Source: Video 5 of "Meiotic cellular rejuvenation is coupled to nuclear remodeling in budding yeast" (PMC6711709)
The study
The authors use time-lapse fluorescence microscopy of diploid Saccharomyces cerevisiae (SK1 background) in sporulation medium to follow nuclear components, including nuclear pore proteins and age-associated material, through the meiotic divisions and gamete formation.

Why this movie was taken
It is part of a survey of tagged nucleoporins from different subcomplexes of the nuclear pore complex in young (not aged) cells. This strain (UB15672) carries two: Nup2-GFP, from the nuclear basket, and Nup49-mCherry, a channel nucleoporin. Frames show green and magenta, presumably GFP and mCherry respectively. No chromosome marker is listed for this strain. Single panel; the caption describes one cell, though the field shows several nuclei. Wide-field, deconvolved images, by default maximum-intensity z-projections. The methods give 15 min between images for 15–18 h at 30°C; no clock is printed. About 73 distinct images, played at 4 per second; many file frames are repeats. Scale bar 2 µm.

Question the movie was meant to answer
Where is each of the two nucleoporins over the course of gametogenesis, and how do their distributions compare?

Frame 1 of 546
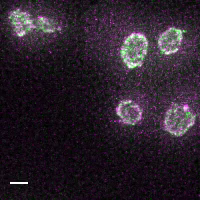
These diploid yeast cells have been moved into sporulation medium, where starvation drives them to replicate their DNA once, divide it twice and package four haploid nuclei into spores. Budding yeast does this by closed meiosis: the nuclear envelope stays intact, so spindles work inside it and nuclear pore complexes remain embedded in a membrane that must be partitioned among the gametes or left behind. The two tagged proteins sit in different parts of the pore. Nup49, in the central channel, helps form the FG-repeat barrier that controls transport; Nup2 is at the nucleoplasmic basket and, in other work, exchanges on and off pores readily. The experiment asks whether the two stay together through the divisions or part ways.

At present most nuclei look undivided, probably before meiosis I, though without a chromosome marker the stage is inferred. They are single round or oval bodies about 3–4 µm across. Nup2 and Nup49 largely share the same punctate rim, as expected if both occupy assembled pores; the puncta across each face are pores on the upper and lower envelope, flattened by projection. One nucleus carries a Nup49-rich focus, perhaps a pore cluster or a protein aggregate. Two smaller nuclei with rougher outlines lie almost touching; they could be the two products of meiosis I in a more advanced cell, or belong to neighbouring cells.

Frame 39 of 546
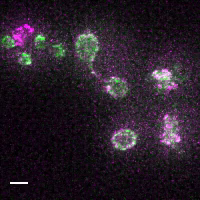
Nup2 and Nup49 are sent to different compartments at meiosis II, not meiosis I. The most advanced cell shows this: its paired nuclei were probably the products of meiosis I, already close to the second division. Within about 15 minutes they had gathered into one Nup49-rich mass with faint Nup2 beyond it. By about 45 minutes Nup2 was concentrated in two touching pairs of small bodies, which then spread into four, presumably the gamete nuclei. Nup49 now lies mostly in a separate clump among them. Nup2 has probably left the old pores and joined the chromatin, by direct binding or by import, while channel components stay in envelope excluded from the gametes.

Meiosis I looks different. The large nucleus extended tapered ends, then split into two bodies joined by a thin envelope bridge, both carrying both nucleoporins. At this bridged stage Nup2 fills the nuclear interior more evenly than Nup49 does, most clearly in the smaller body; one right-hand nucleus looked the same just after its division. This fits the roughly 10-minute release of Nup2 from pores at anaphase I seen with faster imaging (PMC9754704), which images 15 minutes apart catch only by chance. The two right-hand nuclei divided earlier, and their lobes are now gathering into Nup49-bright clusters with faint Nup2 outside, probably entering meiosis II. One nucleus remains undivided, so the cells are asynchronous.

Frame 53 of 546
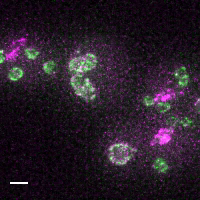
Two more cells have now sorted their nucleoporins, confirming that the separation recurs at meiosis II. In both right-hand cells, Nup2 appeared outside the Nup49-rich mass and within about 30 minutes gathered into small bodies (four in the upper cell, three clearly visible in the lower). The Nup49 clump left among them has lost much of its Nup2, so Nup2 has probably moved to the gamete nuclei rather than merely been made anew there; the remainder suggests that transfer is not quite finished.

In the most advanced cell, one gamete nucleus now shows Nup2 as a clear rim. Nup2 may thus be returning from chromatin to the envelope, probably at inherited or newly assembled pores, though Nup49 there remains weak. The excluded Nup49 persists, now flattened into a streak.

The cell that had just finished meiosis I has lost its visible bridge. Its two nuclei have drawn together and each is becoming two-lobed, probably starting meiosis II. Nup2, which looked more even inside them at the bridged stage, is again concentrated on the rim with Nup49, so any loosening at meiosis I was brief and was reversed. The lasting separation therefore comes after this stage. The undivided nucleus remains round apart from a small point.

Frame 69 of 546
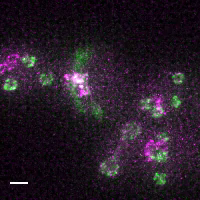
The central cell now parts its nucleoporins as it goes through meiosis II. Its two lobed nuclei first drew together into one mass with Nup49-rich corners. Within about 15 minutes more, Nup2 spread into diffuse lobes reaching outward on both sides, while Nup49 stayed behind in a bright central clump. The lobes lack a punctate rim, so this Nup2 is probably on chromatin or in nucleoplasm rather than at pores. Much of the clump still contains Nup2, suggesting that its transfer is incomplete.

The last undivided nucleus provides the contrast: it pushed out a protrusion, then became two bodies joined by a thin bridge, as expected for meiosis I. Both bodies carry both nucleoporins. One keeps a Nup2 rim; the other is fainter and its Nup2 looks scattered, perhaps a brief release at anaphase I, although its Nup49 is dim too and focus may contribute. Neither protein gathers in a compartment outside the nuclei, so nuclear division alone does not sort them.

In older cells, gamete nuclei show more punctate Nup2 rims, some with overlapping Nup49, consistent with pores being rebuilt or inherited. The excluded Nup49 persists but has loosened: in the lower right cell, the compact clump opened into an arc beside the gamete nuclei.

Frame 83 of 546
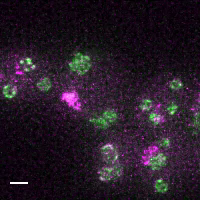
The central cell nearly completes its separation of nucleoporins in about 30 minutes. Nup2 first thinned to a faint strand still joining the clump to the lobe on one side, with a clear gap on the other, while the clump rounded up and still held some Nup2. By now the strand has gone and the clump is almost purely Nup49, supporting the idea that the earlier transfer was unfinished. The Nup2 lobes have condensed into a large body on one side and a touching pair on the other, probably four gamete nuclei with two overlapping in projection. Their diffuse Nup2 has become punctate, with some faint overlapping Nup49, so Nup2 is probably settling back onto pores soon after the parting. Whether that Nup49 was inherited or newly made cannot be told here.

The last cell to divide has lost its bridge, and its two nuclei have drawn together, still sharing both nucleoporins, probably between divisions.

In the oldest cells, excluded Nup49 is dwindling: the leftmost remnant broke into streaks and the upper right clump faded. Degradation is plausible, although the leftmost cell is partly cut off by the field edge.

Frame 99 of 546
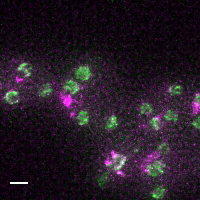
The last cell to divide is now parting its nucleoporins, repeating at meiosis II what the central cell did. Its two nuclei first gained Nup49-rich edges while Nup2 still shared much of the rim. Within about 15 minutes they gathered into one mass with Nup49-bright corners, and a faint, diffuse Nup2 body appeared outside it. Nup2 is probably just starting to enter a chromatin-containing lobe; much of it still overlaps Nup49 in the mass, so sorting is incomplete.

The central cell confirms its four gamete nuclei: the large Nup2 body resolved into two, then both pairs spread apart, one member of each moving inward beside the Nup49 clump. This is probably spore rounding and repacking after the spindle disassembles, though no spore membrane is labelled. The clump has become smaller and more compact, yet remains outside the nuclei; its Nup49 is not visibly rejoining Nup2. In the lower right cell, excluded Nup49 also dims, consistent with gradual loss.

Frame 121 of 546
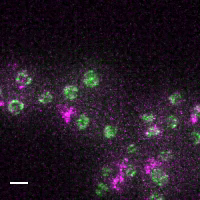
The last cell finishes sorting its nucleoporins over about 45 minutes, so every cell clearly followed here has now parted them at meiosis II. Nup2 first appeared in diffuse lobes on both sides of the Nup49-rich mass, while much of it still overlapped Nup49 in the middle. One image later the mass had lost nearly all its Nup2, and each side held an elongated Nup2 body. These then resolved into four small, separate nuclei, with one now tucked close against the excluded Nup49. Their punctate Nup2 suggests that it is already returning to pores.

The excluded Nup49 stretched into a broken streak between the nuclei, probably because the discarded envelope is displaced or fragmenting as gametes round up. In the central cell, the clump has become looser and more ragged, while the gamete nuclei show Nup2 puncta with faint Nup49 overlap. The discarded Nup49 does not visibly flow back into them, although the movie cannot exclude a small return alongside new synthesis.

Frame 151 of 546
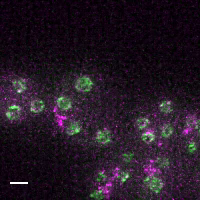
The cells are no longer dividing or sorting; over about an hour, their gamete nuclei consolidate their envelopes while the discarded Nup49 is dispersed or lost. In the upper right tetrad, nuclei that were flattened or irregular become rounder, with clearer Nup2 puncta around the rim and Nup49 on much of the same rim. The leftmost cell's nuclei also carry both proteins, so Nup2 is probably back on pores that contain channel components. Inherited pores and new synthesis could both supply them.

In the central cell, the excluded Nup49 shrinks from a broad, ragged clump to a thin, broken arc squeezed between two gamete nuclei. Contact does not visibly return it to either rim. The last cell to divide has its streak broken into patches, and the leftmost cell's loose Nup49 has nearly gone. Discarded envelope is probably fragmenting before degradation; in other work, vacuolar lysis late in sporulation destroys excluded nuclear material, but no vacuole is marked here.

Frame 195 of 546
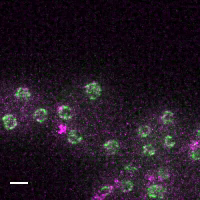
The gamete nuclei keep their rebuilt rims while the cells dispose of discarded Nup49 at different times. In the upper right tetrad, a last Nup49-rich patch sat against one nucleus for over an hour, then vanished within about 15 minutes. No gamete rim brightened in exchange, so this looks like destruction rather than reabsorption, and its abruptness would fit vacuolar lysis. The lower right remnant also shrinks to a small patch late in the interval.

The central cell, which divided later, still has its remnant: the thin arc gathered back into a compact, bright clump between two nuclei, with a smaller patch against one of them. Their combined Nup49 signal stays roughly level over this interval, so the change of shape here is rearrangement, with little loss to show for it. Its persistence also argues against bleaching as the cause of disappearance elsewhere, and suggests each cell clears its remnant on its own developmental schedule.

Several nuclei now show clear hollow rims with Nup2 and Nup49 puncta largely overlapping, consistent with stable pores containing both.

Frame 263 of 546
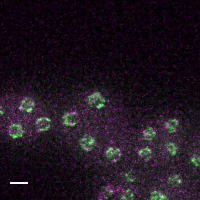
The central cell has now destroyed its discarded Nup49. The clump stayed compact and bright beside its gamete nuclei, then vanished within about 15–30 minutes, together with a smaller Nup49 patch against one nucleus. Neither neighbouring rim gained a matching burst of Nup49, so the excluded material was probably degraded rather than reabsorbed. Such sudden loss of two separate patches fits a cell-wide trigger such as vacuolar lysis. No vacuolar marker is present here, but in a companion movie that has one, the remnant of another core nucleoporin disappears just as the vacuole's outline breaks down.

The lower right cell loses its last small patch at about the same time, and a cell at the right edge does so more than an hour later. The last cell to divide, now leaving the field at the lower edge, has dimmed its remnant but still holds some. Clearance thus remains asynchronous between cells, roughly following the order in which they divided.

The gamete nuclei survive this disposal, keeping round rims where Nup2 and Nup49 puncta largely overlap. Destruction is therefore selective: whatever removes the discarded pores spares those in the gametes, probably because spore membranes or walls shield them.

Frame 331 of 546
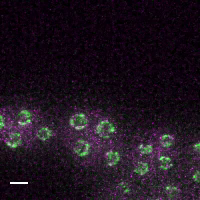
The gamete nuclei are now in a stable, post-disposal state: in the two tetrads that can be followed fully, the central one and the former upper right one, now drifting toward the lower right, all four nuclei keep round, punctate rims in which Nup2 and Nup49 still largely overlap. Over about two hours no new Nup49-rich clump forms outside them, and neither protein leaves the rim. The parting was therefore transient, and basket and channel components are together again in lasting pores.

The central tetrad's nuclei change position abruptly. They lay in a stretched, staggered row, then within about 15 minutes closed into a compact group, their mean spacing falling from about 5.1 to 3.9 µm, while diffuse Nup49-channel signal around them rose by about half. The mother cell has probably collapsed around its spores as an ascus; in other work, ascus compaction follows rupture of the mother vacuole (PMC10890087). Here it comes about 2.75 hours after the cell lost its Nup49 remnant, so collapse is not the immediate result of whatever destroyed that, and the cell could simply have rotated. The haze may be mCherry that resists proteolysis, or autofluorescence, concentrated by the shrinkage, since the Nup2 channel's haze rises too; it does not sharpen into new rim signal. The former upper right tetrad mainly drifts with its neighbours, keeping its arrangement.

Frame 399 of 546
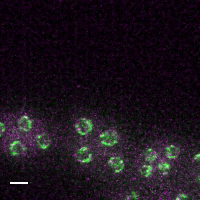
The gamete nuclei stay in their stable state. Over another two hours or so, all four nuclei in both the central and the former upper right tetrads keep hollow, punctate rims of roughly constant size, with Nup2 and Nup49 still overlapping in many puncta. Neither protein forms a new clump or leaves the envelope, so the shared rim looks like the settled arrangement in gametes. The bright patches change place around each rim from one image to the next, probably because pores drift in the membrane or the nuclei turn, rather than because new pores are being built.

The diffuse Nup49-channel haze around the central tetrad fades by about a quarter, while that around the left one hardly changes. Leftover mCherry is probably being cleared slowly at different rates; that difference between neighbours makes bleaching alone unlikely, although focus could contribute. The rims do not gain Nup49 as the haze falls, so recycling is not evident. The central nuclei keep their compact grouping, while those of the former upper right tetrad draw slightly closer together, from about 2.9 to 2.6 µm mean spacing, as expected if an ascus still holds them.

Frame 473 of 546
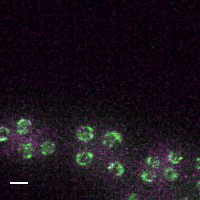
The gamete nuclei remain in the same settled state for roughly another two and a half hours. All four nuclei in the central and former upper right tetrads keep their size and punctate rims, and no nucleoporin-rich clump forms outside them. Some rims now look like open crescents, but those nuclei showed fuller rings shortly before. Pores are therefore probably shifting around the envelope, or the nuclei are turning or moving in focus, rather than losing pores on one side.

Nup2 dominates the rims, while Nup49 is weaker and coincides with only some of the puncta. Shared pores are still the best reading, but dim mCherry at this stage makes full overlap hard to prove. The diffuse Nup49-channel haze around the left tetrad has thinned slightly, as it did earlier around the central one, without brightening its rims. Slow clearance of leftover mCherry fits, though bleaching could contribute. The nuclei stay grouped in fours, as expected for spores held quiescent in an ascus.

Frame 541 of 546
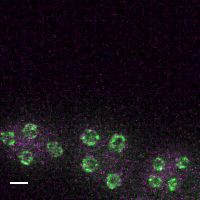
The gamete nuclei end the movie in the same settled state, about two hours on, with no further division, envelope discard or parting of the nucleoporins. The rims that looked like open crescents, in two of the central nuclei, became fuller punctate rings within about an hour. This supports shifting pores, turning nuclei or focus over loss of pores from one side. The left tetrad, now almost wholly in view, also has four rimmed nuclei, so all three tetrads share this outcome.

Nup2 still dominates the rims, and weak Nup49 coincides with some of its puncta. A diffuse Nup49-channel haze lingers around the left and former upper right tetrads with little clear further loss, so continued clearance is not evident here.

Overall, Nup2 and Nup49 stay in the same nuclei through meiosis I, with signs that Nup2 briefly leaves the rim, and part at meiosis II, when most Nup2 goes with the gamete nuclei and much Nup49 is left outside. They then share gamete rims again, while the discarded Nup49 fades and its last pieces vanish, probably by vacuolar lysis.

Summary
Starved diploid yeast divide their nuclei inside a persistent envelope, so old nuclear pores must be inherited or discarded. Times are estimates assuming 15 min per distinct image. At the start, Nup2 and Nup49 share punctate rims. Both stay in the dividing nuclei through meiosis I, even across thin envelope bridges, although Nup2 briefly looks more even inside some of them. At meiosis II, Nup49 gathers in a central mass while diffuse Nup2 moves outward, probably onto chromatin or into the nucleoplasm. The first cell had sorted by about 0.75 h, the right-hand pair by 1.75–2 h, the central one by 2.75 h and the last by 3.75–4 h. Within about 30 min of parting, Nup2 looks punctate in four gamete nuclei; faint Nup49 overlaps some of these puncta early and marks most rims by about 5 h. The discarded Nup49 spreads and loses much of its signal over the first hours, then its last compact pieces vanish abruptly: by about 6.25 h in the upper right tetrad and 7.25 h in the central one, in both about 4.5 h after sorting, probably through vacuolar lysis. The central nuclei close into a compact group at about 10 h. Gamete rims then stay stable to about 18 h.

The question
Nup2 and Nup49 occupy the same envelope before meiosis and again between the divisions (frames 1 and 53). At meiosis I Nup2 seems to loosen from the rim for a short time (frame 39), as faster imaging has shown (PMC9754704), but it does not leave the nuclei. The lasting separation comes at meiosis II: most Nup2 goes with the gamete nuclei, while much Nup49 stays in an excluded mass (frames 39, 69, 83 and 121). Afterwards both are found on gamete rims, and the excluded Nup49 is lost (frames 151 to 263). The movie answers clearly where each protein goes, and every cell followed through meiosis II agrees. It answers only partly how they get there: without a chromosome marker, the stages and chromatin binding are inferred, and inherited Nup49 cannot be told from newly made Nup49. Dim mCherry leaves late overlap less certain (frame 541).

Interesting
1. Nup2 passes through a diffuse, rimless phase at meiosis II before returning to puncta (frames 69 to 83). In later work all the basket proteins tested leave the pore core at this stage and return to gamete nuclei (PMC9754704), so Nup2 probably moves with its basket partners, but this movie cannot tell riding on chromatin from import. I am confident of the phase, not of its mechanism. Test by adding a histone marker and a second basket protein, and by deleting Nup2's chromatin-binding or import regions.

2. In the central cell, two separate Nup49 patches vanished within 15–30 min, and three cells lost their last patch about 4.5–5 h after sorting. Clearance may follow a cell-wide trigger on a developmental clock; the nuclei regrouped and haze rose only about 2.75 h later, so ascus collapse may be a separate step. The abrupt loss is well supported; the cause is a guess. Test with a vacuolar membrane marker in this strain and protease mutants.

3. Gamete rims end with Nup2 dominant and Nup49 weak, unlike the rims in frame 1. New pores may have fewer channel components, or mCherry may mature slowly or bleach. Confidence is low. Test by swapping the tags and measuring both against a scaffold nucleoporin.

